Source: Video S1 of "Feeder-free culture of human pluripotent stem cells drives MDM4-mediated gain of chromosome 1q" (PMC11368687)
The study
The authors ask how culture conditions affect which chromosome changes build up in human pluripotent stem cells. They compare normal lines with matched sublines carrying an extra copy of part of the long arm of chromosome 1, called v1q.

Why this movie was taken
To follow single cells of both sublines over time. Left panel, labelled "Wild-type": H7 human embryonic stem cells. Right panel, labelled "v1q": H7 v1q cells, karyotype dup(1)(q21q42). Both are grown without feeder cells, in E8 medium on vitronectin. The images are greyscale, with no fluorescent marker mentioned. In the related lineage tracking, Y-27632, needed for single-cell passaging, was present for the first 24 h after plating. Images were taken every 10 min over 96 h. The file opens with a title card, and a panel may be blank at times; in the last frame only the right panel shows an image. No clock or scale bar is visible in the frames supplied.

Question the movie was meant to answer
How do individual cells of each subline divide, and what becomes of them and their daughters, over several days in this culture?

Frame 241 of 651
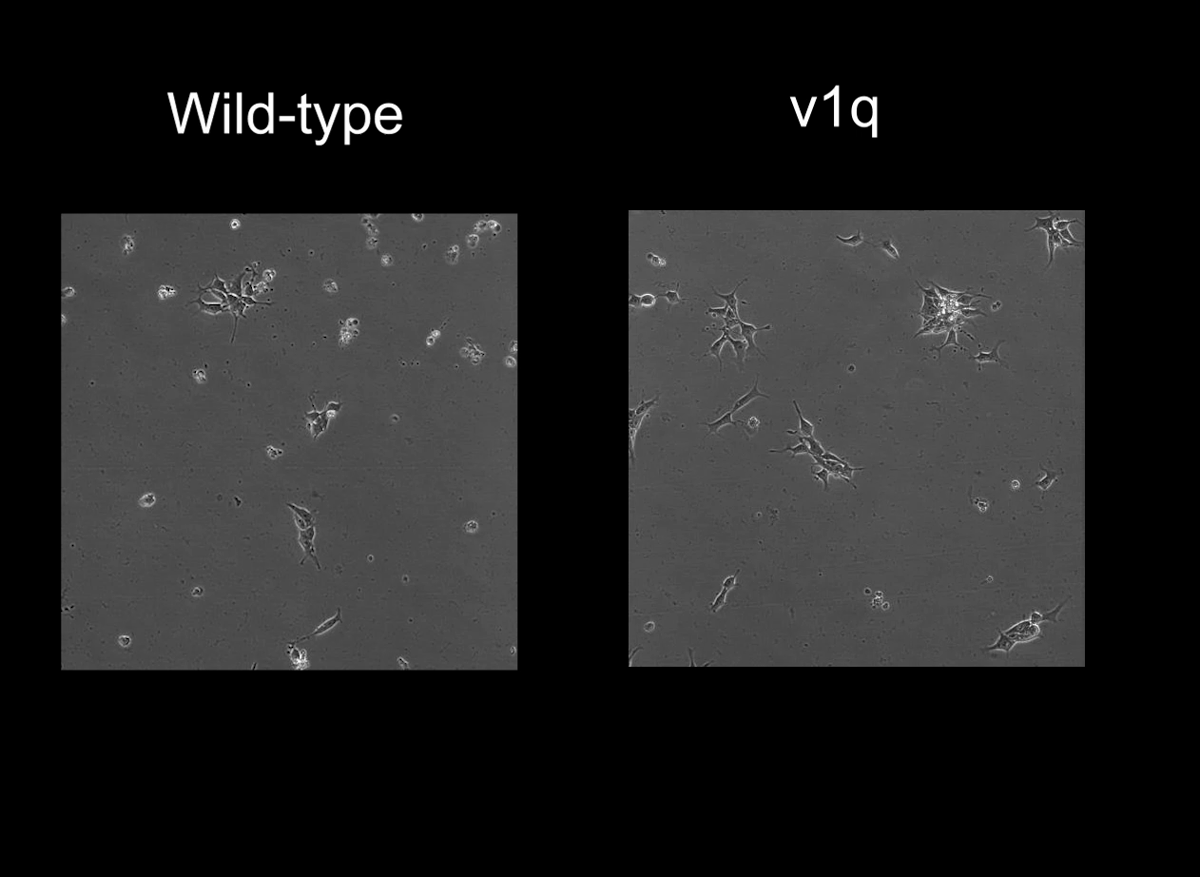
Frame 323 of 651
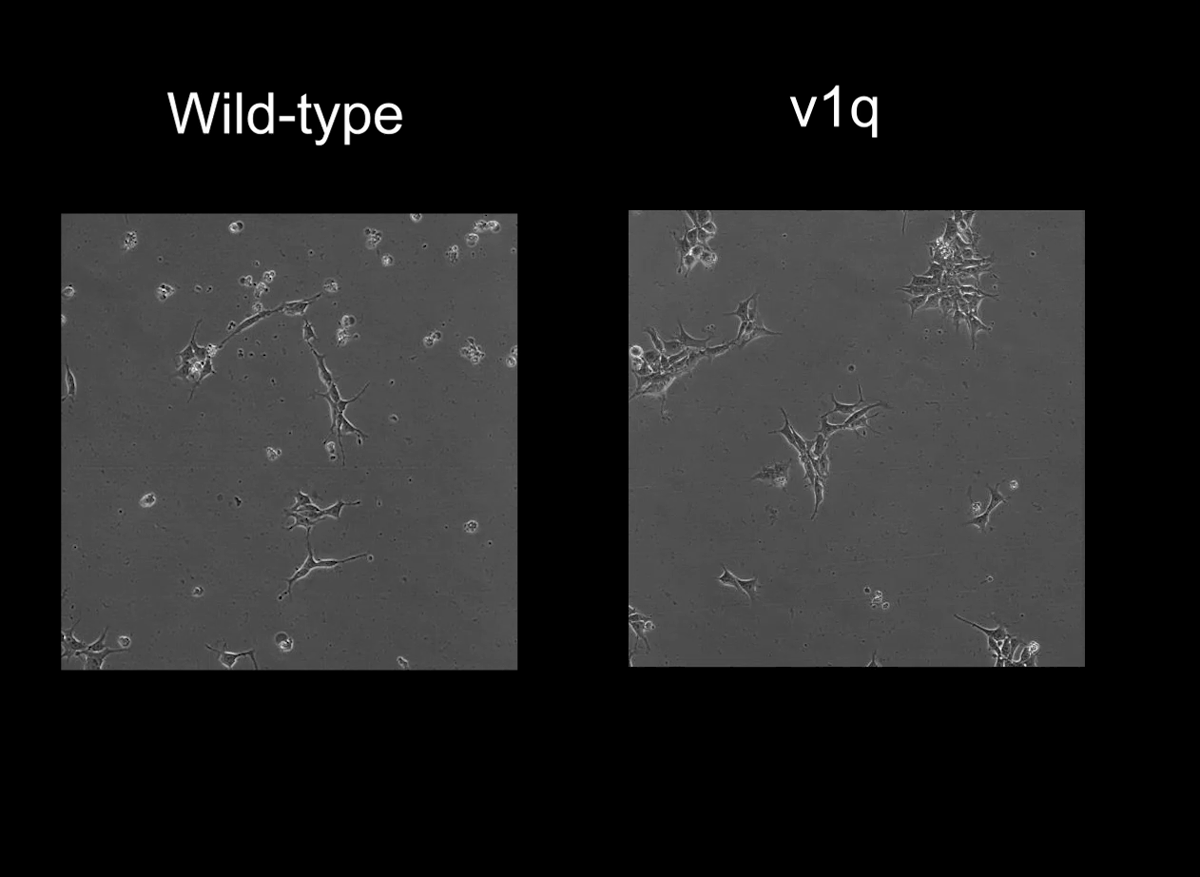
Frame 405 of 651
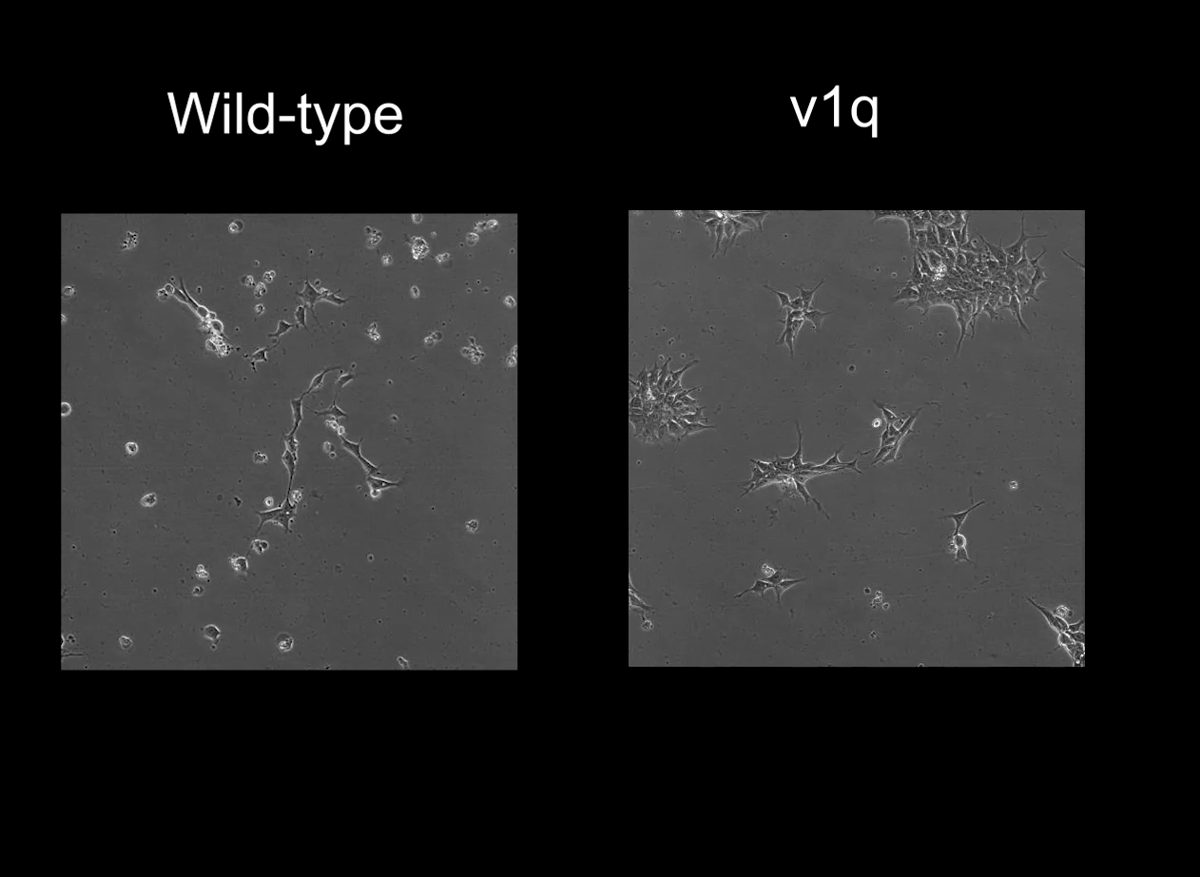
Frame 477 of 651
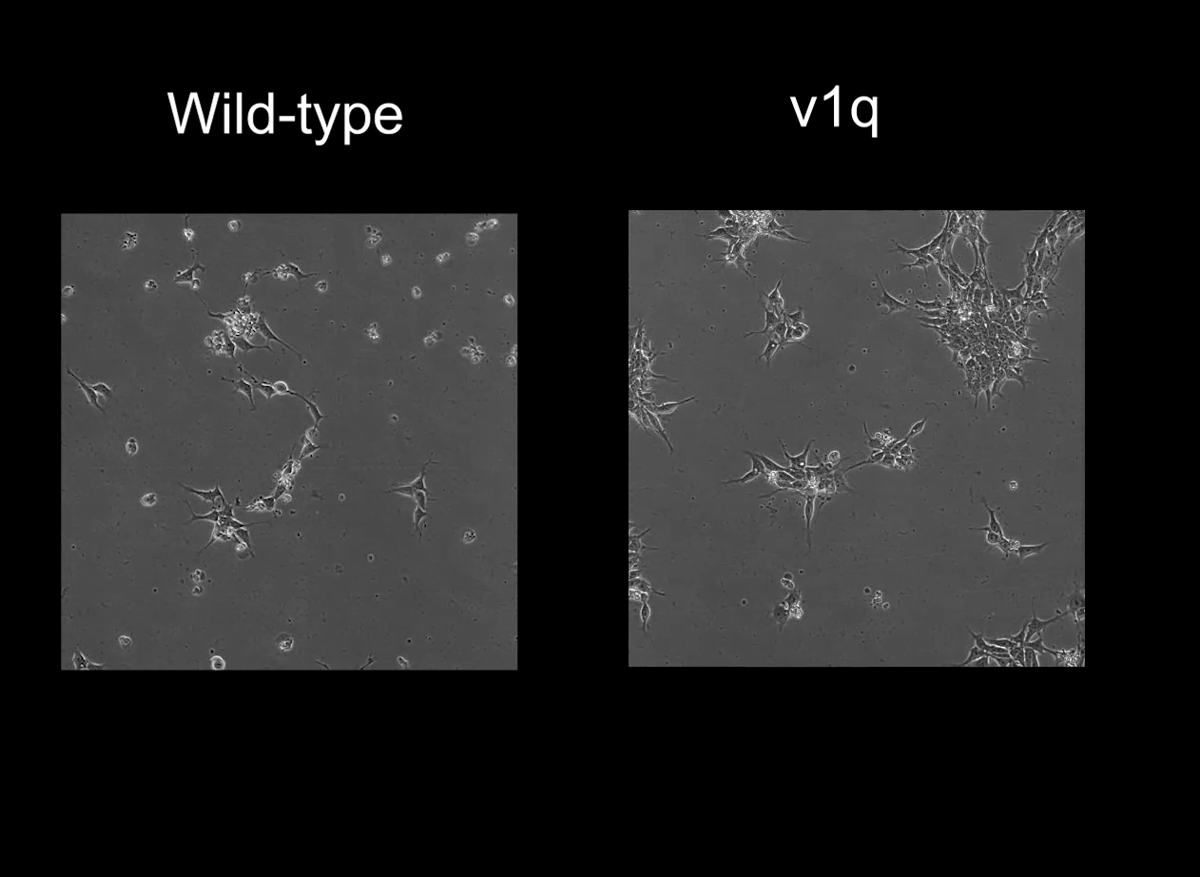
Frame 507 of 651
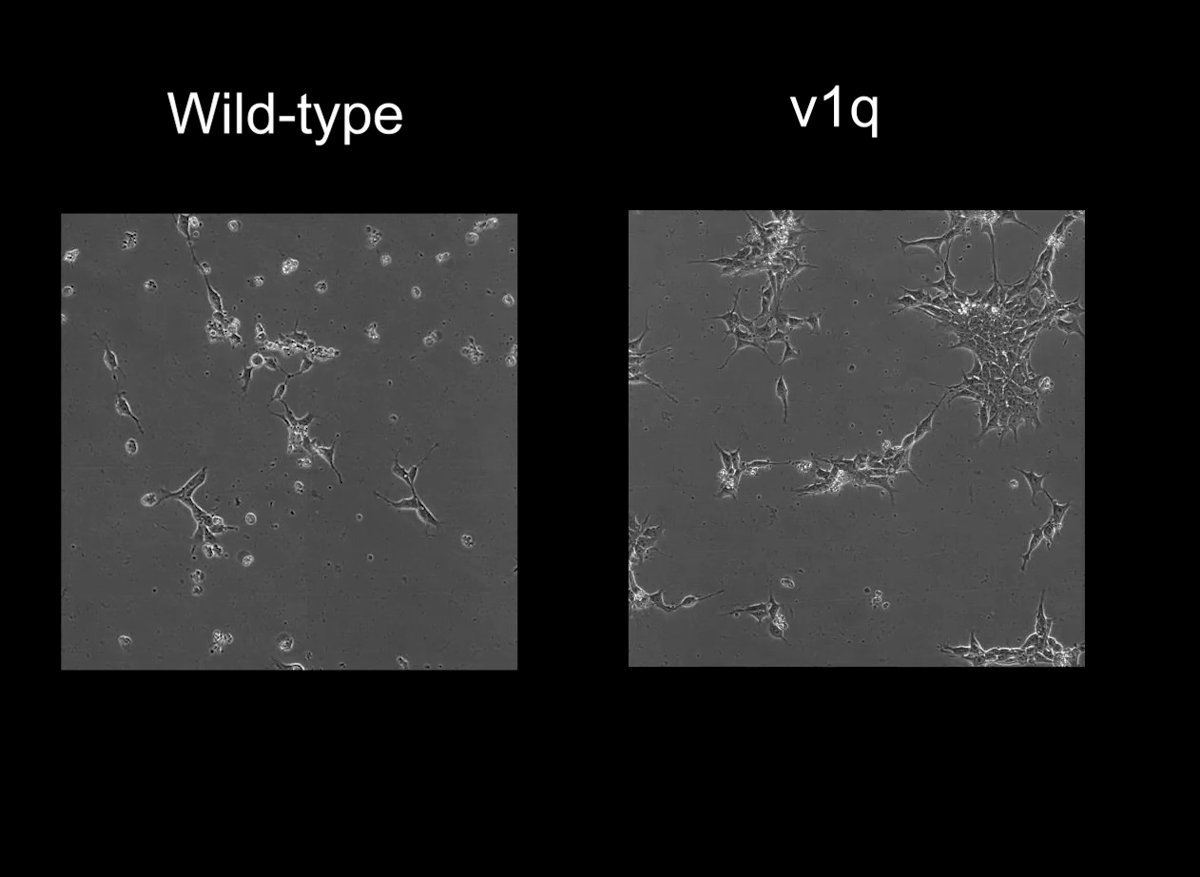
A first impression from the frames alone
Wild-type sisters and cousins die in a narrow window after normal-looking mitosis. Frames and notes: each mother rounds, splits cleanly and respreads into healthy-looking daughters. Both daughters then become granular within about 1 to 3.7 h. At the left edge two neighbouring cells divide about 2 h apart and all four daughters die; the second mother enters mitosis as the first daughters collapse. Inference: a shared defect passed through mitosis, such as under-replicated DNA or mis-segregation, could start a death programme in early G1. Dying neighbours or a local insult could also do it. Death after division is known in hPSCs; the paired timing and family clustering are the parts worth measuring.

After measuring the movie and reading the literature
Sister stem cells die together soon after division
In wild-type human embryonic stem cells grown without feeders, both daughters of an ordinary-looking division often die close together in time; four such pairs are clear in this movie, but the paper already plots the pattern and the same group has already offered the explanation in earlier work.

What cannot be said comes first. The movie carries no marker, so it cannot show what the mother passes on. The decisive test, sisters against unrelated neighbours at equal distance, could not be run.

What is seen is clear. In 4 of 4 claimed wild-type divisions both daughters re-spread, at least briefly, and then turn granular. Upper right: 2.0 and 2.3 h after splitting. Low field: 3.3 and 3.7 h. Left edge: two daughters healthy at frame 545 are both dead at 547, 2 h old; the touching cell enters mitosis in that interval, divides, and loses both daughters within about an hour. The two left-edge mothers probably came from one mitosis near frame 405, so the four dead cells are probably first cousins. There is no frame jump. These are selected cases: at least seven other wild-type divisions showed no death in view for up to 4.7 h.

The paper's own trees (Fig 4G) allow a count. Of 71 resolved wild-type divisions, 34 end with both daughters dying, 14 with one and 23 with none. One-sided outcomes are rarer than chance even within 12-h time bins (14 against 26.7, p=0.00015). Sister ages at death correlate (r=0.69, founder bootstrap 0.48-0.85). Sisters therefore share fate and timing. Several results go the other way: only 10 of 34 pairs die with both daughters inside 4 h, 9 of 34 differ by more than 4 h, cousin-pair clustering is not significant (p=0.12), mothers of early-dying pairs did not cycle longer (p=0.54), and my one-sided share is lower than the published bar (20% against about 33%).

Contact-spread death is weakened by one touching cell that carried the debris and survived. Death linked to ROCK activity or detachment remains serious: double death is 2 of 20 divisions before 24 h and 32 of 51 after, and Y-27632 is known to rescue it (PMC4110749).

The finding is ordinary for this field. The source plots it in Fig 4G and 4I, and its Fig 7 proposes damage-driven wild-type death. The 2014 H7 study reported it, and PMC7355123 reduced double-daughter death with nucleosides and gave the first reader's explanation. Correlated sister death times are known in drug-treated cancer cells (PMC6299096). What may be left is one number, the sister correlation in untreated hPSCs.

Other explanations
1. Local insult or contact-spread death, about 20-25%. For: left-edge pairs touch and die about 1 h apart in clock time at different ages. Against, 1 case: a cell touching the dying low-field sisters carried their debris at 401-415 and was still moving at 419; its relatedness is unknown, and it merges with a group afterwards. Another nearby cell was alive at 435. Not tested at equal distance.
2. ROCK/myosin-driven or detachment-related death at division, about 25-30%, can coexist. For: Y-27632 shifts DD to SS in PMC4110749 and its authors propose this. In Fig 4G, 2 of 20 divisions before 24 h, but 32 of 51 after, end DD; time since plating and inhibitor removal are confounded. Against: 8 of 8 claimed daughters re-spread at least briefly, and (a) falls at about 22 h, nominally still in inhibitor.
3. Shared p53 or apoptotic priming without DNA damage, about 30%: predicts the same correlations and is not separated here.
4. Chance in a high-death culture: under 2% for sisters (permutation). Not rejected for clustering of cousin pairs (p=0.12).
5. Splice or display artefact: under 2%.

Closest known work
Nearest: PMC7355123 (opened, passages read). hPSC lineage trees; more abortive divisions with death of both daughters without nucleosides; says this is expected if replication-stress mitotic errors are catastrophic for both daughters. Same phenomenon and inference; differs in line (MIFF1) and, in passages read, no sister-time correlation. Left as new: only that correlation figure.
PMC4110749 (opened, passages): H7; DD 62% after first and 40% after second division; median death 8 h after the first division; relieved by Y-27632 and adaptation. Same line and scoring; other culture conditions.
PMC6299096 (opened, passages): HCT116 with cisplatin; apoptosis times correlate in sisters (0.64) and cousins (0.38), not explained by proximity. Same statistic; drug-treated cancer cells.
PMC6411485 (not opened, abstract): frequent mitotic errors, rapid NOXA-dependent death in hPSCs.
PMC5364389 (not opened, abstract): mother S-phase damage sets daughter G1 arrest through p21; arrest, not death.

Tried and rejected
Splice at the synchronous death: none. Bright-area trace as an automatic death clock: fails on a surviving control. Death of the touching third cell at 405: closer view shows it surviving with debris. Longer mother cycle before early double death: the left family was slow (about 21 and 23.5 h), but the trees show no difference (p=0.54). Cousin-pair clustering: p=0.12. Full division census: abandoned, too many false candidates in clumps and debris, so no movie-wide rate is claimed. Sister against neighbour at equal distance: could not be run.

